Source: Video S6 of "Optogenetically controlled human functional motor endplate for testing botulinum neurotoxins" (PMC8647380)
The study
The authors grow motor neurons derived from human induced pluripotent stem cells on top of myotubes from an immortalised human skeletal muscle line (AB1167c4), as a culture-dish model of the motor endplate, and use light stimulation and calcium imaging to test drugs and botulinum neurotoxins on it.

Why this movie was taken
It belongs to the set-up of the optogenetic assay, with no drug or toxin mentioned. Muscle cells were transduced with the calcium sensor GCaMP6f (CMV promoter; brighter when calcium rises), shown here in greyscale. Neurons were transduced with the light-gated channel ReaChR-citrine (synapsin promoter). Stimulation is 20 pulses of 590 nm light, 20 ms each, at 20 mW/cm2 through an optical fibre. Imaging is on a spinning-disk microscope at 37 °C and 5% CO2. Single panel, covering before and after stimulation; the frame interval, the moment of stimulation in the file and the scale are not given.

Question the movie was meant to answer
Does the calcium signal in myotubes differ before and after light stimulation of the motor neurons, and if so, how?

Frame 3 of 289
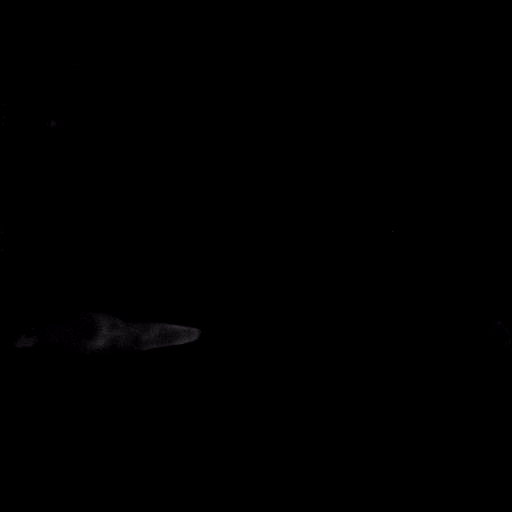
This culture rebuilds the human motor endplate: iPSC-derived motor neurons carrying the light-gated cation channel ReaChR grow over myotubes, the multinucleated fibres formed when myoblasts fuse. In a working junction, 590 nm light depolarises the neuron, its action potentials open terminal calcium channels, and vesicles release acetylcholine. Nicotinic receptors then depolarise the muscle membrane, Cav1.1 gates the ryanodine receptor RyR1, and the sarcoplasmic reticulum releases calcium that drives contraction. Only the muscle is meant to carry GCaMP6f, so a myotube that brightens after light to the neurons would suggest that the whole chain works. This chain includes the SNARE-dependent release step that botulinum toxins cut.

The muscle is already starting a calcium rise, and no stimulation has been announced. In the first two frames the large tapering myotube is almost invisible; now its midportion and tapered tip shine while its blunt end stays dim. A change this fast within one frame cannot come from sensor level or thickness, so it probably reports release from the sarcoplasmic reticulum that began in, or is strongest in, those two regions. In other human cultures, myotubes without neurons typically do not contract spontaneously but do so once innervated (PMC7909653), so unprompted motor neuron release is a plausible trigger here.

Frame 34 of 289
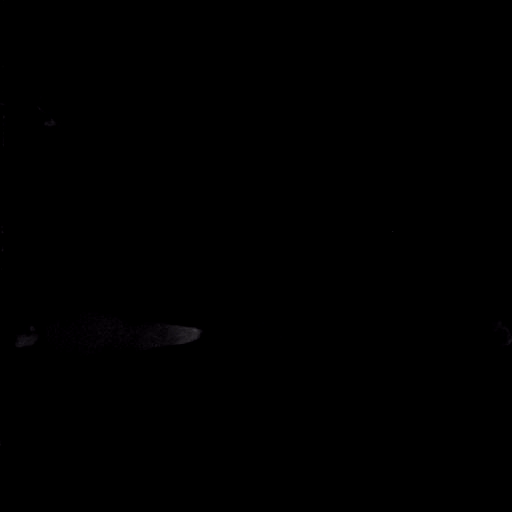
The muscle has fired at least twice since the first frames and now shows a third, weak calcium rise. One frame after the first glow the whole line activated: the swollen myotube brightened most at its tapered tip and midportion, and a stretch beyond the tip, a rounded cell beside it and a rounded end cell joined in. All of it was dark again one frame later. A similar, weaker activation came and went within single frames about sixteen frames later. Release through RyR1 followed by SERCA reuptake fits such brief, repeated events, with the decay mostly complete within one frame interval.

Now only the tip is clearly bright, with a faint haze in the midportion and a trace in the end cell. This is either a weaker event or one caught early or late, so its patchiness need not mean a slow wave.

The record has gaps: in most of the frames between, the muscle is blanked out while other cells remain. During one gap the exposed edge of the end cell brightened, so at least one more rise was probably hidden. Nothing here ties these events to light, and they are probably spontaneous.

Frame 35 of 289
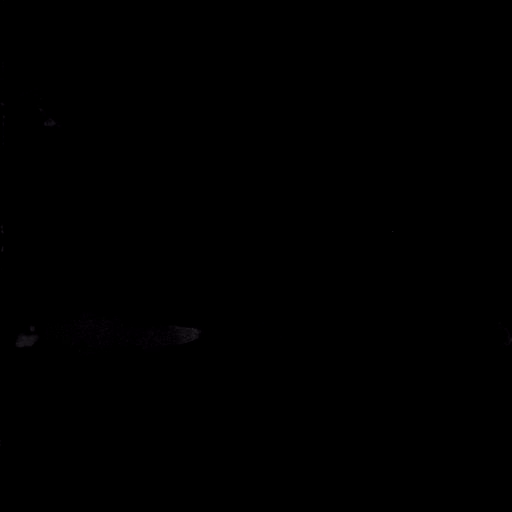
The myotube's calcium is falling at its tapered tip, so the whole visible fibre is nearing a dim baseline. The tip loses more than half its glow within one frame while keeping its outline and position, which argues against contraction or movement out of view. The small bright body near the fibre's other end does not dim, so a general loss of illumination or bleaching is unlikely. SERCA uptake into the sarcoplasmic reticulum would produce such a decline, with GCaMP6f's own calcium unbinding slowing what we see.

The midportion is already close to the darkest level the display can show, so its decay can no longer be followed. A fibre-wide decay that is visible only where calcium was highest fits as well as release confined to the tip.

No myotube brightens here. This is the tail of a small rise, probably spontaneous, but its trigger remains unknown.

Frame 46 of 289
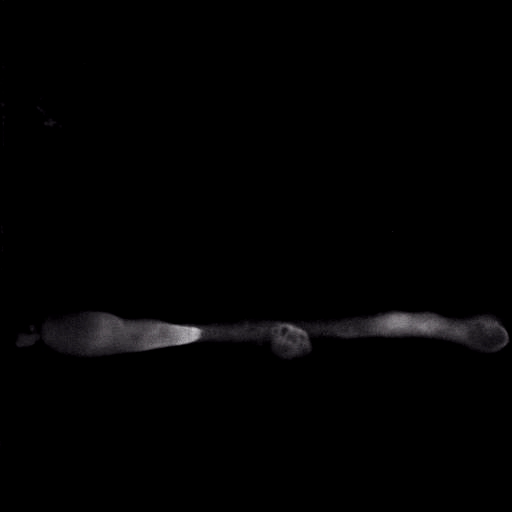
Calcium has now risen through the whole line of muscle, more strongly than in any earlier rise, and the muscle contracts slightly. The swollen myotube brightens along its length, most at its tapered tip, and the stretch beyond, the rounded cell beside it and the end cell all light up. The small body at the fibre's blunt end brightens far less and the branched cell not at all, so stronger illumination or leaked stimulation light is unlikely. Release from the sarcoplasmic reticulum through RyR1 is the likely source.

The end cell's outer margin is drawn inward and the far stretch straightens, while the swollen part stays put, so shortening is local and small. This is what calcium binding to troponin should produce.

The abrupt step at the tip suggests two myotubes meeting end to end, though one uneven fibre is possible. A shared trigger would explain their joint rise: motor neuron input to both, or electrical coupling between immature myotubes.

The muscle is blanked out in the ten frames before, so the onset is hidden. The exposed edge of the end cell brightened twice in that time, which suggests that further rises went unseen.

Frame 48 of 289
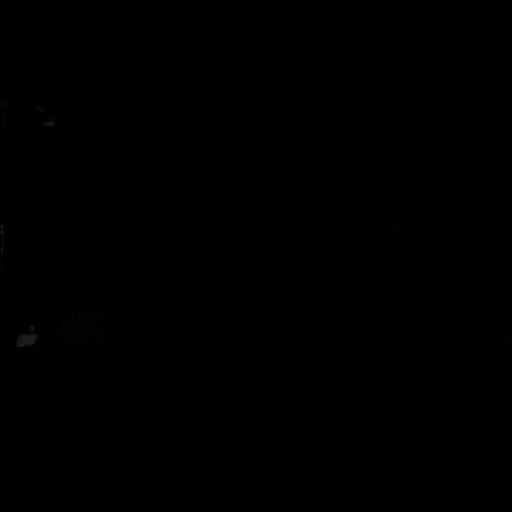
The myotubes' cytosolic calcium is now back to a very low level along the whole line. The swollen fibre, the stretch beyond its tip and the rounded cell beside it all drop almost to black. The small body beyond the fibre's blunt end persists, so lost illumination or focus is unlikely. Its constancy suggests debris or a cell not taking part, though not which.

The rise was not uniform on the way down. In the frame between, the tip and far stretch dimmed a little while the midportion band grew brighter, so calcium may have still been spreading or being released there, or a second activation followed closely. Then everything fell within one frame. SERCA uptake and GCaMP6f unbinding could do this if the frame interval is long compared with clearance, so the pump rate cannot be read here, nor can the shared fall prove coupling.

Near-black here is the bottom of the display range, so resting sensor glow may be present but too weak to show. The fibres can recover quickly, but the trigger remains unknown.

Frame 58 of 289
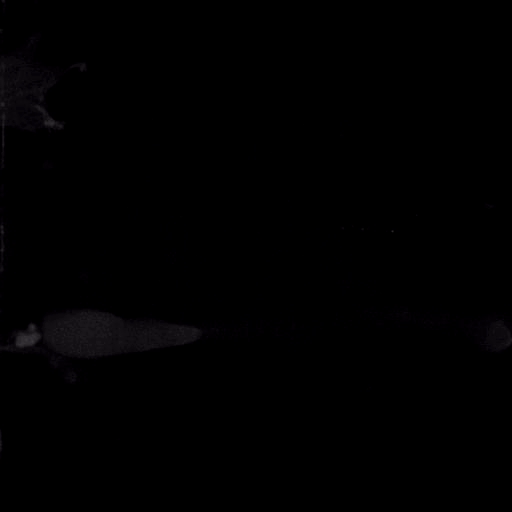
The swollen myotube is at rest, and its resting GCaMP6f fluorescence has become visible. It glows faintly and fairly evenly from blunt end to tapered tip. The small body beside it, a branched cell at the opposite side of the culture and the faint background all brighten in the same frame, so the display or exposure changed and this is not a muscle response. The glow therefore gives a first view of the fibre's baseline sensor signal, roughly even along its length.

The stretch beyond the tip stays almost dark at rest, so it holds less sensor, is thinner, or lies partly out of focus.

In the nine frames before, the muscle was blanked out, leaving only the outer edge of the end cell exposed. That edge brightened and faded, then brightened again, so the end cell, and probably the whole line, fired at least twice unseen. The muscle is thus more active at baseline than the visible frames suggest. Nothing yet ties this activity to the light pulses.

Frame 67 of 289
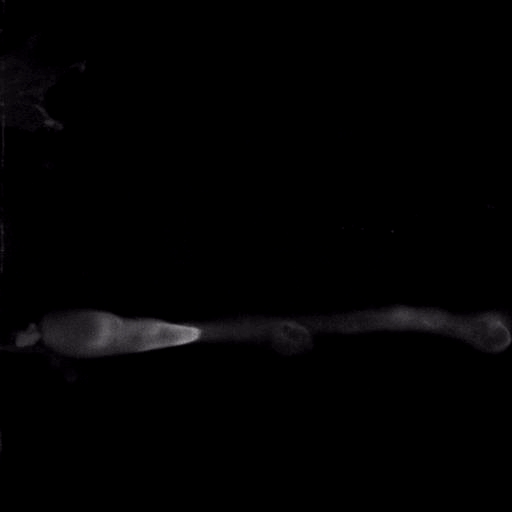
The line of muscle is activated again: cytosolic calcium is clearly higher from the swollen myotube's tip through the stretch beyond it and into the rounded end cell, with the rounded cell midway joining in. The small bright body and the branched cell stay about as bright as before, so stronger illumination is unlikely.

The swollen fibre glowed almost evenly at rest just one frame before, yet now its tip and midportion band rise far more than its blunt end. Sensor level or thickness alone would not explain that; regional differences in RyR1-mediated release are plausible. The pattern resembles the earlier activations, probably reflecting stable muscle organisation or a common starting site.

For five frames shortly before, a straight-edged blank area covered the muscle and the small body together. The part of the end cell left exposed brightened about threefold and then decayed over two frames, so another rise was probably hidden only six frames before this one. Such recurrence fits spontaneous neuron-driven firing as well as evoked firing, and the fibre outline shows no clear contraction here.

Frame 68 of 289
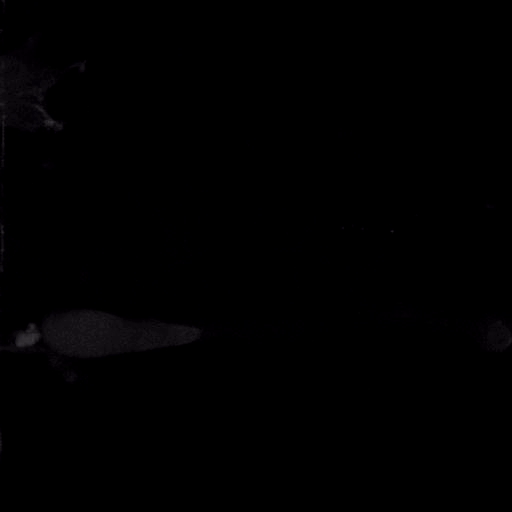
The swollen myotube has returned to low cytosolic calcium, and its neighbours fall with it. Its bright tip and midportion band give way within one frame to a faint, almost even glow, while the stretch beyond and the rounded cell midway nearly vanish and the end cell stays barely visible. The small bright body and branched cell hold steady, so lost illumination is unlikely. SERCA reuptake would clear the calcium, but a one-frame fall cannot give its rate without the frame interval.

This even glow matches the level just before the rise, so it is the fibre's resting GCaMP6f fluorescence. The tip therefore does not simply hold more sensor; it probably reached higher calcium during activation, perhaps through denser or more excitable release sites. Its position is unchanged, so no relaxation movement shows. Spontaneous and light-evoked triggers both remain possible.

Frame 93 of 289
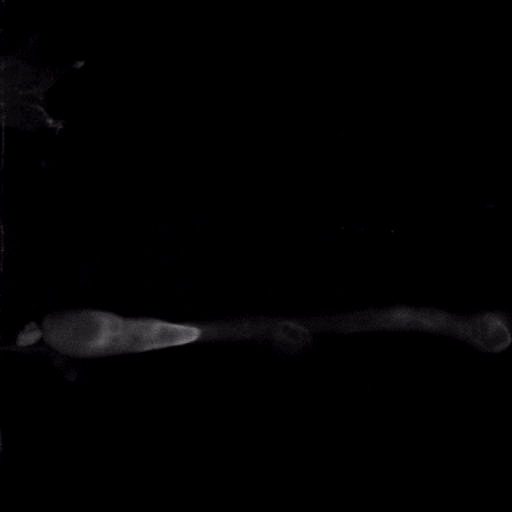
The line of muscle fires strongly, repeating the earlier pattern: cytosolic calcium rises most in the swollen myotube's tip and midportion band, less at its blunt end, and also in the stretch beyond, the rounded cell midway and the end cell. The small bright body and branched cell do not brighten, so this is not stronger illumination. Such a reproducible map suggests stable differences in release capacity along the muscle, and a joint rise fits electrical coupling or shared input.

The muscle was not simply quiet before. A modest whole-line rise came about eighteen frames earlier, and only the nine-frame rest after that is seen in full. In three blanked stretches the exposed edge of the end cell brightened each time, once very strongly, so further rises were probably hidden.

The tip and rounded cells are brighter at their margins than inside. Immature myotubes often have few T-tubules, with Cav1.1 and RyR1 paired near the surface, so release may be strongest there; nuclei or vacuoles that exclude sensor could also darken the interior.

A tiny bright spot in the tip appeared and faded just before the modest rise, perhaps a local release that failed to spread. The trigger remains unknown.

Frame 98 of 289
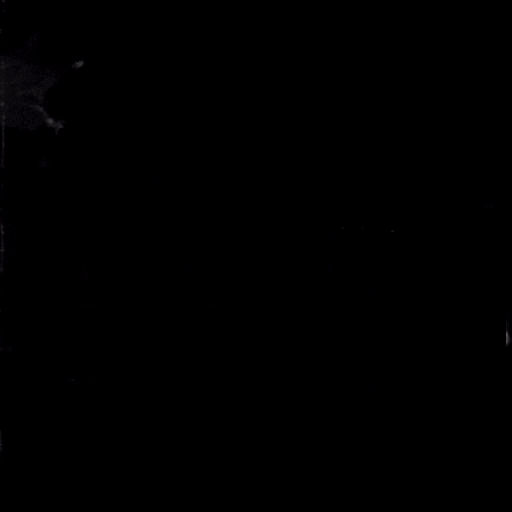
The muscle clears its calcium, rests, and then probably fires again out of sight. Calcium falls within one frame to the faint, even GCaMP6f level and stays there for four frames, so clearance is quick relative to the frame spacing.

Now the swollen myotube, its neighbours and the small body beside it disappear together behind a straight-edged blank area, while the branched cell and background specks stay put. The fibre has not moved away: the blank cuts straight across cells that remain in place at its borders, so it is a gap in the record and carries no information about the fibre's calcium or position.

Only the outer edge of the end cell stays exposed, and it is the useful clue. Its surface becomes much brighter than at rest, and the exposed part is narrower, as if the cell were drawn inward. That combination fits a strong calcium rise with a small contraction, although one cell's edge cannot show whether the whole line took part. Light-evoked or spontaneous triggering remains unresolved.

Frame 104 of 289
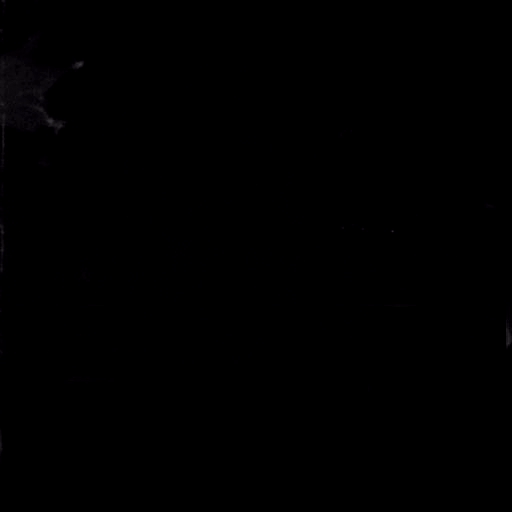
The muscle completes another strong activation before it is blanked from view again. When the line becomes visible it has high cytosolic calcium, brightest in the swollen myotube's tip and midportion band, with the far stretch and both rounded cells raised. One frame later most of that calcium is gone, but clearance is not complete: the tip, far stretch and end cell still lie above their resting glow. SERCA reuptake, with GCaMP6f unbinding slowly behind it, would give such a tail, and the exposed edge of the end cell keeps fading after the rest is blanked.

The fibre reappears exactly where it was, so the gaps reflect missing image, not contraction and recoil. This rise follows the probable hidden one by about four frames, so the muscle can already fire at short intervals.

The branched cell stays steady, but the small body at the blunt end is clearly dimmer than before the gap. It is losing signal on its own, perhaps by bleaching, detachment or cell damage, and is no longer a good reference. Spontaneous bursting remains the simplest reading while no stimulation is marked.

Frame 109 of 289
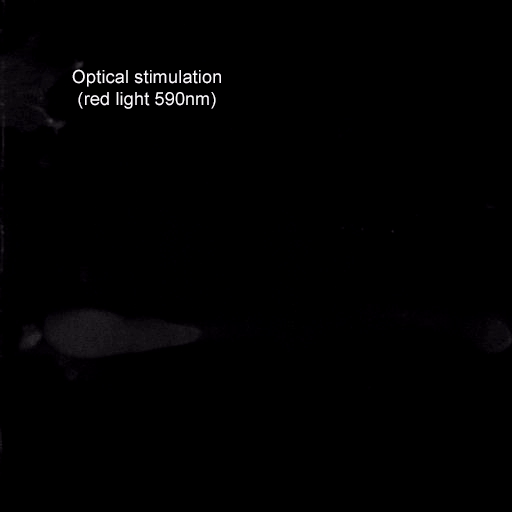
The muscle is at rest as the caption announcing 590 nm stimulation appears. If that caption marks the first pulses, the earlier calcium rises happened without light to the motor neurons, so they were spontaneous. Motor neuron release could still drive them: in other human co-cultures, innervated myotubes start contracting on their own, and nicotinic blockers stop them (PMC7909653).

The rest is very recent. Two frames before the caption, while the fibre was still blanked out, the exposed edge of the end cell rose to about three times its resting brightness, so a rise was probably hidden there. One frame later the whole line is visible at only its even, resting GCaMP6f glow, so SERCA has finished most of the clearance.

The glow holds steady as the caption appears, so no evoked rise shows yet. ReaChR and synaptic transmission act within milliseconds, but the exact pulse time is not shown. The light response must exceed a baseline that is busy, and partly unseen, in frequency, size or timing. The small body by the blunt end keeps dimming and cannot serve as a control.

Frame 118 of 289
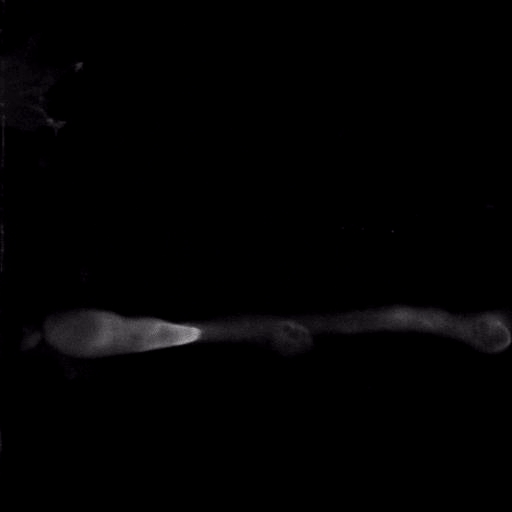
The muscle activates twice around the stimulation caption: once modestly while it is on, and now strongly as it ends. Midway through the caption the swollen myotube's tip brightened about threefold for one frame, with a weaker rise in the far stretch and end cell, and then returned to rest. Four frames later the tip and midportion band are far brighter, with the stretch beyond, the rounded cell midway and the end cell raised too. The branched cell and small body do not brighten in either event, so leaked light is unlikely.

ReaChR-driven acetylcholine release could have triggered RyR1 release, but two rises are not proof: their pattern and size match the earlier, apparently spontaneous events. The pattern therefore probably reflects the muscle's own organisation and not the trigger.

The caption does not mark single pulses, so no latency can be read. If light began when the caption appeared, the first rise came about five frames later, which is long for a transmission step that takes milliseconds.

From rest to high calcium takes one frame here, with the fibre staying in place.

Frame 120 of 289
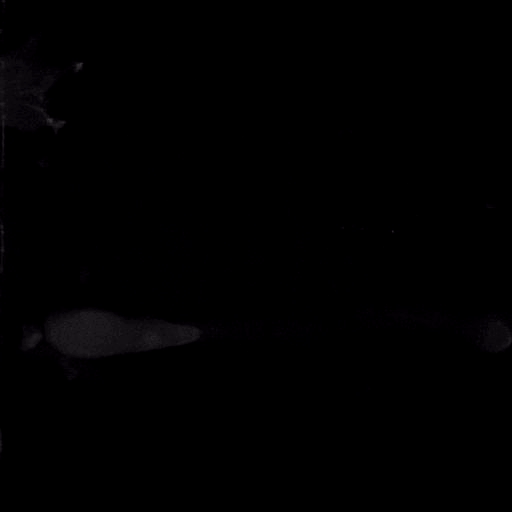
The muscle has cleared its calcium and returned to rest after the strong activation at the end of the stimulation caption. The rise lasts two frames: in the first the swollen myotube's tip and midportion band dim only slightly while the far stretch and end cell hold their level, and in the next all drop to the faint, nearly even GCaMP6f glow. The stretch beyond and the rounded cell midway almost vanish, and the end cell stays barely visible. The small body and branched cell barely change, so the fall is in muscle calcium, probably through SERCA reuptake. The short plateau could mean prolonged release, or a second activation before the first had cleared; the clearance rate stays unread.

If the pulses came in a long fast train, summed release should hold calcium high for longer; this brief rise instead resembles the earlier, apparently spontaneous ones. It could still be one evoked response, or one of several to spaced pulses. Whether rises now recur more regularly or more often is the better test.

A small spot in the tapered part stays slightly brighter, perhaps residual local calcium or concentrated sensor.

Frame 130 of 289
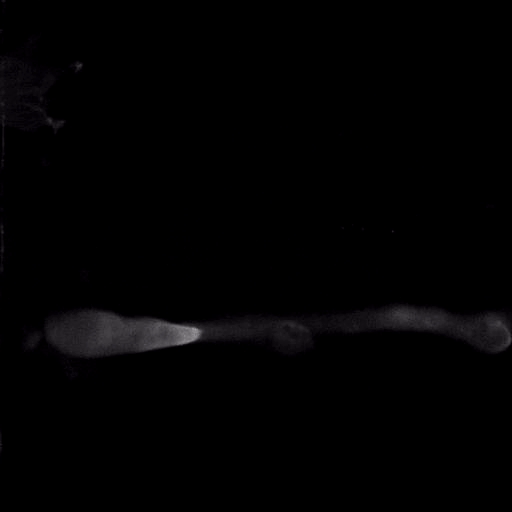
The muscle is now releasing calcium in repeated, separate bouts. After a short rest, the line shows a modest rise, strongest at the swollen myotube's tip and faint in the stretch beyond. It falls back to the even resting GCaMP6f glow, then rises much more strongly through the tip, the far stretch and both rounded cells. The branched cell and small body do not brighten, so leaked light is unlikely.

Counting the rise at the caption's end, three come about five to seven frames apart. This could reflect spaced light pulses driving acetylcholine release, but it is not clearly faster than before: the exposed edge of the end cell indicated probable rises two to six frames apart during the blanked parts of the baseline. Spontaneous bursting therefore remains as good an explanation. The weaker rise may have been caught off its peak, so its size need not mean less release.

SERCA apparently clears each rise before the next, without visible summation. The small tapered spot has vanished, favouring residual or local calcium over concentrated sensor.

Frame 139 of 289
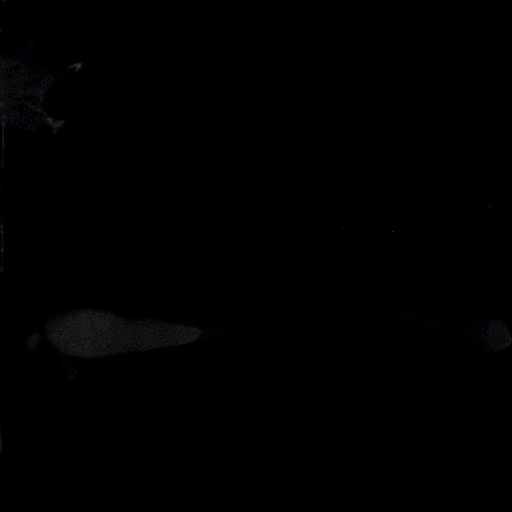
The muscle fires in a fast run. After the strong rise, the line activates three more times, three, three and two frames apart, growing stronger from the first to the last, then rests at its even GCaMP6f glow. The branched cell stays nearly steady, so these are calcium changes in muscle. Such firing is what spaced ReaChR-driven acetylcholine release would produce, but the pulses are unmarked and a spontaneous burst could look the same; probable rises two frames apart also occurred before the caption.

Recovery is not uniform. One frame after the strong rise the swollen myotube's tip has lost most of its signal, while the stretch beyond and the rounded cells keep well over half of theirs, so two fibres with different SERCA clearance or release timing are plausible. The first new rise stands out in the midportion band, the second at the tip, and the third in both. The release "map" is thus not fixed: the camera may catch different phases of one spreading release, or the starting site may vary. The outlines hold, with no visible contraction, and the closing pause need not mean the pulses have ended.

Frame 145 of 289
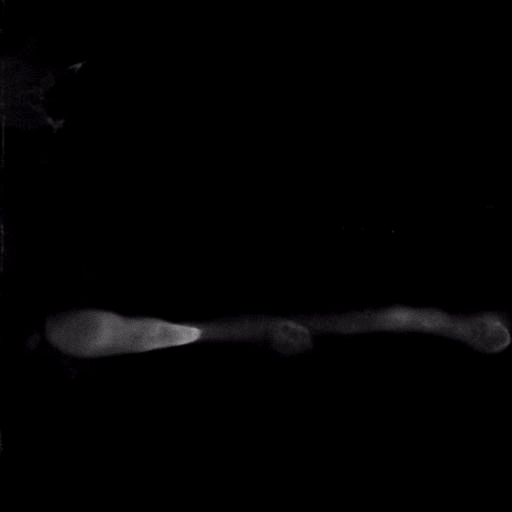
The muscle rests for several frames and then fires again as a whole, so the fast run was a cluster and not a steady change of pace. Cytosolic calcium jumps within about one frame in the swollen myotube, most strongly at its tip, and in the far stretch and both rounded cells. The branched cell and small body do not brighten, which again argues against leaked light. Intervals that stretch from two or three frames to seven do not fit evenly spaced pulses that each succeed. Failed transmission, refractory muscle, a finished train or spontaneous bursting could explain the gap.

During the rest, a small spot near the start of the tapered part brightens for about two frames and fades without spreading. Because it arises from an already quiet fibre, and lies nearer the midportion than the spot seen after the caption's first strong rise, it is better read as a separate local release, perhaps from a few RyR1 or IP3 receptor clusters, than as leftover calcium. The spot fades before the line fires, and the brightest region is the tip, so nothing shows that it triggers the wider event.

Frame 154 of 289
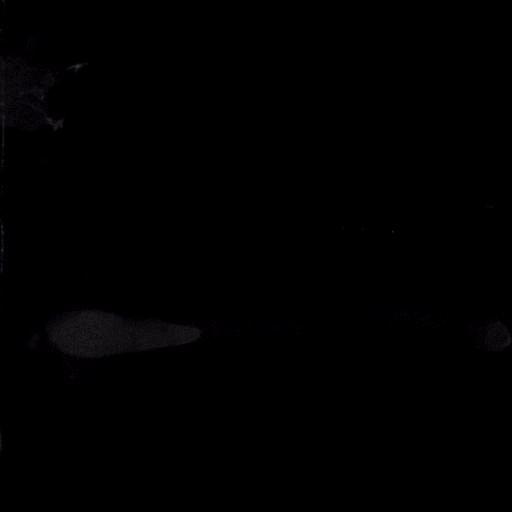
The muscle is back to firing quickly, with whole-line activation three and then five frames apart, each followed by a return to the same faint resting GCaMP6f glow. The long rest before may have been missed activations in an irregular, fast rhythm. That fits ReaChR-driven acetylcholine release with occasional failures, but spontaneous bursting is not excluded.

The first new rise is much the stronger: the tip reaches about one and a half times, and the far stretch well over twice, the brightness of the rise before it. It also moves the muscle. The far stretch straightens, the rounded cell midway shifts, and the end cell's outer margin is pulled inward, while the swollen part stays fixed. The movement is gone within two frames. Excitation is therefore coupled to contraction, and movement shows when calcium is highest.

The sarcoplasmic reticulum clearly refills between events. The decay is caught in steps, a large fall and then a small one, as SERCA uptake should produce. During that tail a small spot in the tapered part and the far stretch stay slightly raised, so slow local clearance or late release there remains possible.

At the strongest rise the midway rounded cell shows dark holes, favouring vacuoles or nuclei that exclude sensor over surface-only release.

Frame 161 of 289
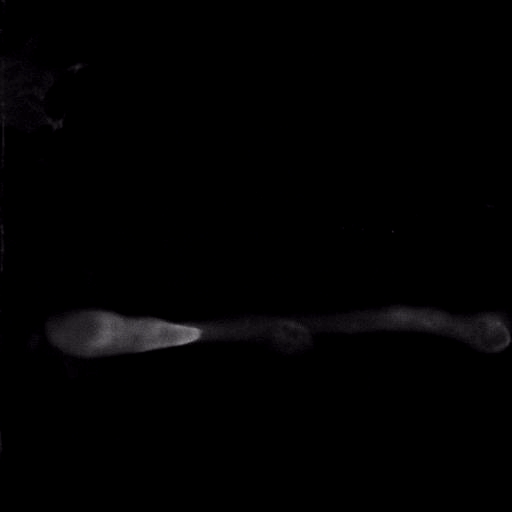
The muscle repeats its fast run. The whole line activates three times, about three and then two frames apart, and the swollen myotube returns to nearly the same faint resting GCaMP6f glow between rises. SERCA therefore still keeps up, and the last rise is about as strong as the first, so store depletion is not evident. The branched cell stays steady, against leaked light. Closely spaced activations are compatible with light-driven acetylcholine release, but the uneven spacing still allows spontaneous bursting, and equally close pairs probably occurred before the caption.

The strong rises share one pattern: a bright tip and midportion band, with a darker blunt end. The weaker middle rise is more even, and the blunt end is closer to the band. That end therefore holds sensor, and was probably caught as calcium spread in from release-rich regions while the peak decayed. This supports different phases of one repeated event, and weakens my earlier suggestion that the starting site varies. These rises are weaker than the one that moved the muscle, and no clear movement shows with them.

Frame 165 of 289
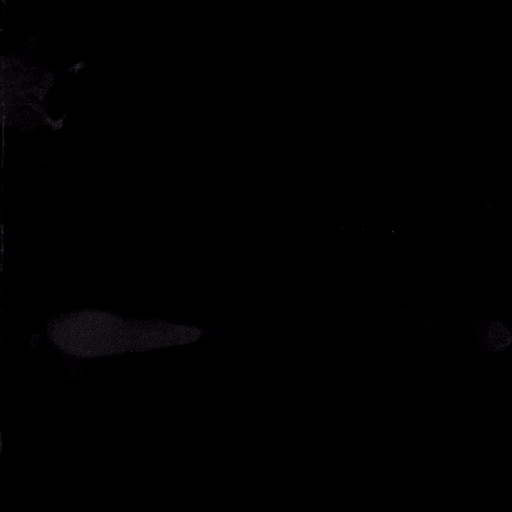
The muscle keeps up its fast pace: the whole line fires once more, about three frames after the last rise, and is back to the faint resting GCaMP6f glow one frame later. The quick rhythm now spans several activations, which fits repeated ReaChR-driven acetylcholine release better than a chance pair, although a sustained spontaneous burst is still possible. Because each rise fills only about one frame, some may fall between frames, so the uneven spacing is weak evidence against a regular drive.

Clearance after the earlier rise is again a large drop, then a small one, with the tip's edge and far stretch last to settle, as expected for SERCA uptake plus GCaMP6f unbinding. In the new rise the blunt end nearly matches the midportion band, yet the tip and far stretch are still strong. Evenness there therefore need not mean the whole event is fading, as I suggested; calcium may equalise locally while other regions stay high, or release may vary between events. The outlines hold, with no contraction evident.

